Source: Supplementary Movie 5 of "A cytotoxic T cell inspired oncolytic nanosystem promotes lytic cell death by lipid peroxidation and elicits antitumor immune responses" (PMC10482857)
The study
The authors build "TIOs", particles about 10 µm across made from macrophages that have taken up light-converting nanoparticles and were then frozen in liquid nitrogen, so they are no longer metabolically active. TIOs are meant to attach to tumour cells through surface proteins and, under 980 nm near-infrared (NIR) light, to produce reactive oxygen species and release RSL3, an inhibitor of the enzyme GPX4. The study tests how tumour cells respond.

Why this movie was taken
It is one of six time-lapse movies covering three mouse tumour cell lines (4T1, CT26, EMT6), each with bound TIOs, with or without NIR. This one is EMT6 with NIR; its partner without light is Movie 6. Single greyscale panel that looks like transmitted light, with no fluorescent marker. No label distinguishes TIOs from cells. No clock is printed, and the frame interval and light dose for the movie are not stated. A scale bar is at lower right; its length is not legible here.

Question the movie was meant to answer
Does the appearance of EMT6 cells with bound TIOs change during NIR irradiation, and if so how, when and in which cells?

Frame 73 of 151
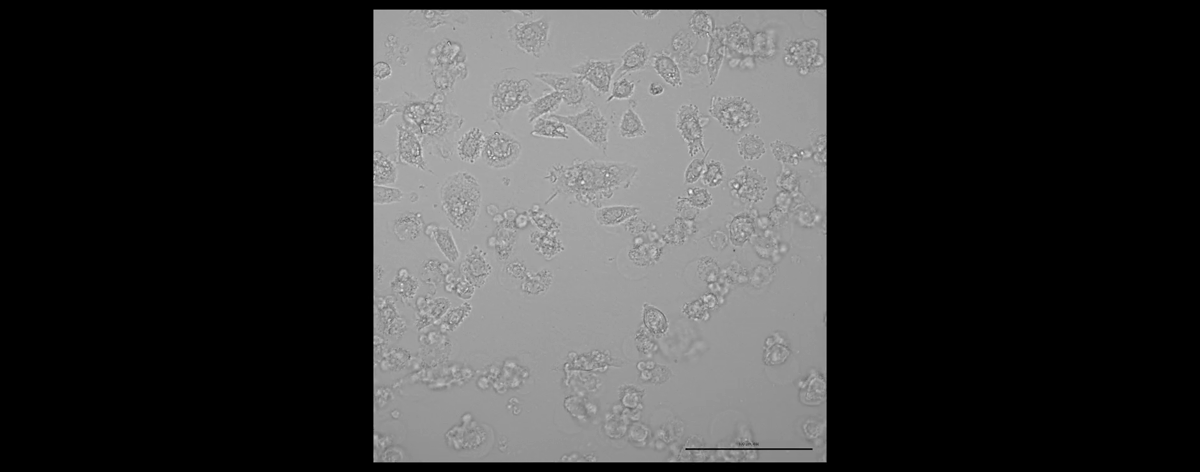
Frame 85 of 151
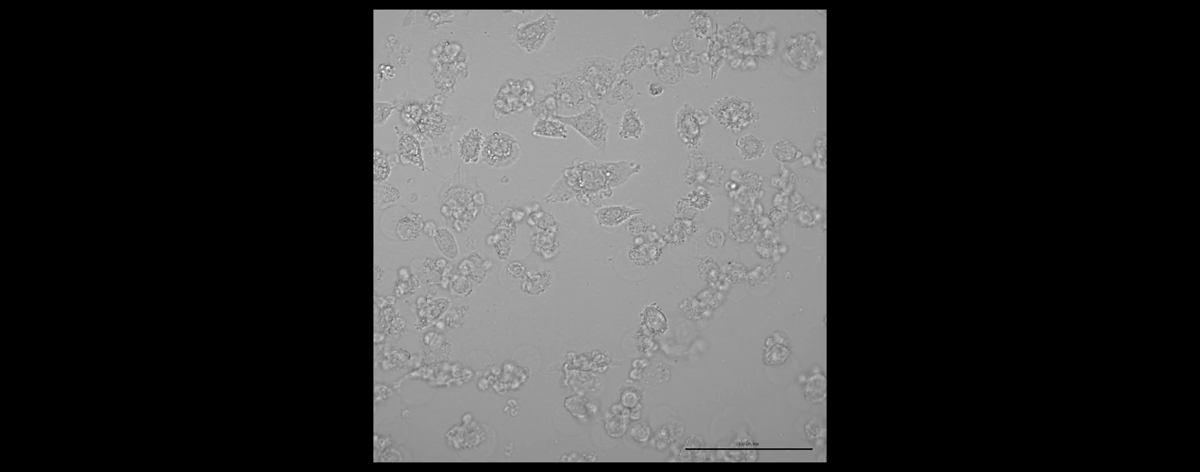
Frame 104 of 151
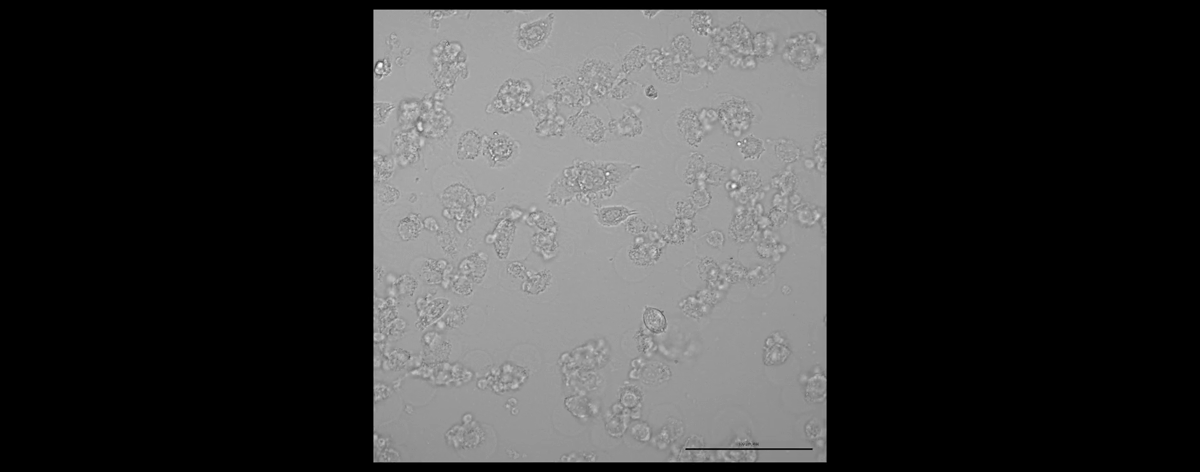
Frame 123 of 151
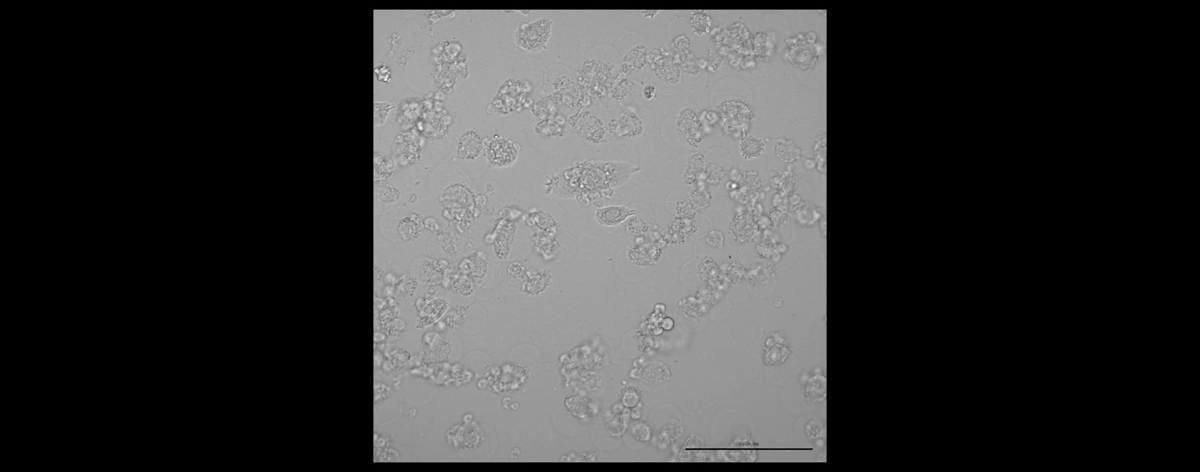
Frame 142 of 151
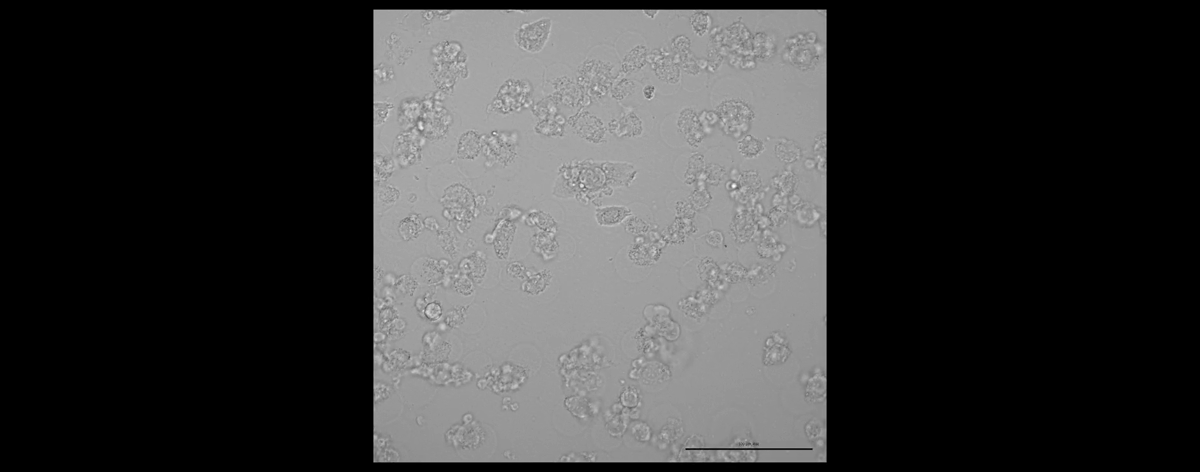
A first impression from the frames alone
A cell blebs, recovers a smooth outline, then blebs again and lyses. Seen: a small bleb stands on the cell's lower side at frame 61. Beads line parts of its rim at 69–85, and a granular cap covers its upper end at 85–86. By 91–95 the rim is smooth and sharp and stays so to about 108. The cell is a refractile sphere at 112, lobed at 116–138 and ballooned at 142–146. My earlier note that it simply held its shape to frame 110 missed the first episode. Established: cells can reseal or shed damaged membrane, and ESCRT-III has been reported to delay ferroptotic lysis. Inference: the first episode was sublethal damage that was repaired, and a later insult or exhausted repair killed the cell. Ordinary reversible cortical blebbing, or a neighbour's beads overlapping the rim, remains possible.

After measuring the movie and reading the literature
Tumour cell's beaded rim smooths before it bursts
In one film of light-treated tumour cells, two of six beaded cells that were followed lost the tiny beads around their edge, stayed nearly smooth for about 20 frames and then burst; the film cannot show whether the smooth stage was repair.

A tumour cell that blebs, turns smooth and later bursts could be one that mended its membrane for a while. The first reader saw such a cell in EMT6 under near-infrared light. The sequence is real; whether it is repair cannot be tested in this film, which has no dye, calcium or repair marker.

At full resolution the oval cell shows one bright bleb at frame 61, small dark beads that change position from frame to frame, and a faint cap at 86. By 90 the rim is clean, and it stays almost smooth to 111. Between 111 and 112 the cell contracts; large lobes follow, then pale ballooning at 140-146. On the rim facing away from its granular neighbour, the fraction of angles with a dark spot was about 0.2 at 67-88 and 0.01-0.02 at 89-104; roughness halved from 0.89 to 0.45 px. Neighbour overlap, drift and focus do not explain this.

One part of the story weakens. Before frame 59 the rim was not smooth either (0.87 px), because a thin spiky edge was being drawn in. The firm result is the loss of roughness.

Two of six beaded cells followed in this movie show the sequence. The second, at x 406, y 226, is beaded at 29-42, smooth at 44-63, and lyses at about 65-71. Three others burst without a smooth interval and one stayed beaded. None of the few cells examined in three other movies showed all of it, though a 4T1 cell lost projections as it rounded and burst long after. In the dark, fine projections come and go on surviving cells, judged by eye only.

I favour, at about even odds, ordinary surface rearrangement: a stressed cell rounds, holds spare membrane in small blebs, clears them and bursts later (a check for the general fact). Evidence against is real: the target did not shrink as it smoothed, and the second cell shrank mostly afterwards. Failing activity is also possible, since the second cell's interior motion fell while smooth, although the target contracted strongly later. Repair remains open because ESCRT-III counters RSL3-induced lysis.

The source passages and Fig. 4 report bubbling and lysis, not a smooth interval; supplementary figures were not viewed. The authors' reply calls EMT6 death pyroptosis, so 'ferroptotic' is unproved here. I rate it a real, modest case of known behaviour.

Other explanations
1) Sublethal membrane damage repaired by ESCRT-III shedding or resealing, then a fatal second insult (about 20%). For: CHMP4B puncta form in RSL3 ferroptosis and ESCRT-III counterbalances death (PMC8167089); beads vanish quickly after the cap at 86. Against: roughness was similar before frame 59; no shed beads followed away; fine projections occur in the dark. Its tests (dye entry, calcium, CHMP4B) cannot be run on this film. 2) Smoothing as loss of active bleb cycling through failing energy or cortex, i.e. worsening (about 20%). For: in 2 of 2 cells that smoothed, death follows. Against: the target then contracts abruptly and throws large dynamic blebs at 112-118; its interior frame-to-frame change stays 3.0-3.7 grey levels against 0.2-0.6 in background. The second cell shows no such contraction: it swells and lyses, so that argument covers 1 of 2 cells, and its interior change does fall while smooth (5.2 to about 2.8-3.2), which favours this rival. 3) Neighbour's beads or burst-sphere debris over the rim (about 5%). Against: beads lie on the free upper rim and go while both neighbours remain; some lower beads may still be debris. 4) Focus, codec or duplicate-frame artefact (about 5%): see observation details. Mode of death is a separate matter: the peer-review reply says EMT6 is gasdermin E positive and calls TIO+NIR death of EMT6 pyroptosis, so ferroptosis is not established here.

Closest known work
Nearest: PMC8167089 (opened by keyword). Same: cells under RSL3 round, form a single swelling bleb and break down; CHMP4B puncta form and ESCRT-III counterbalances death. Differs: it uses markers, and the passages read describe no beaded rim that clears before lysis. What is left as new: a nearly smooth interval of about 20 frames between beading and lysis, seen in 2 of 6 cells of one film, cause untested. Others opened by keyword: PMC4807848, rounded cells store surplus surface in bleb-like protrusions; trypsin detachment and modelling, no death. PMC10329692, neuronal cells recover from profound blebbing once ethanol is removed; apoptosis-like and the cells survive. PMC9622947, review of ESCRT delaying regulated death; no such time course in passages read. Not opened, search openings only: PMC4632591, PMC10753850.

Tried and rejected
Threshold-and-opening segmentation failed: the core filled the window (4149 px in every row), so its dark-fraction and sd values are discarded; only interior-change lines are used. First polar contour followed the inner rim (areas 257-803 px), discarded. The outermost-texture outline works for the target and second cell but jumps inward on dark cell A and outward to debris, so a measured dark comparison is MISSING; the dark comparison is by eye. The same outline fell without a truly smooth rim in cell K (about 3.0 to 1.7 px at 73-78, then 2.8 before lysis) and the spiky cell (about 3.0 to 2.0), so a fall in roughness alone is not specific to the target. Roughness before frame 59 is contaminated by the retracting margin. Neighbour overlap tested by using only the free upper rim. Movies 2 and 4 not opened. Cells picked by eye, so 2 of 6 is a count, not a frequency.

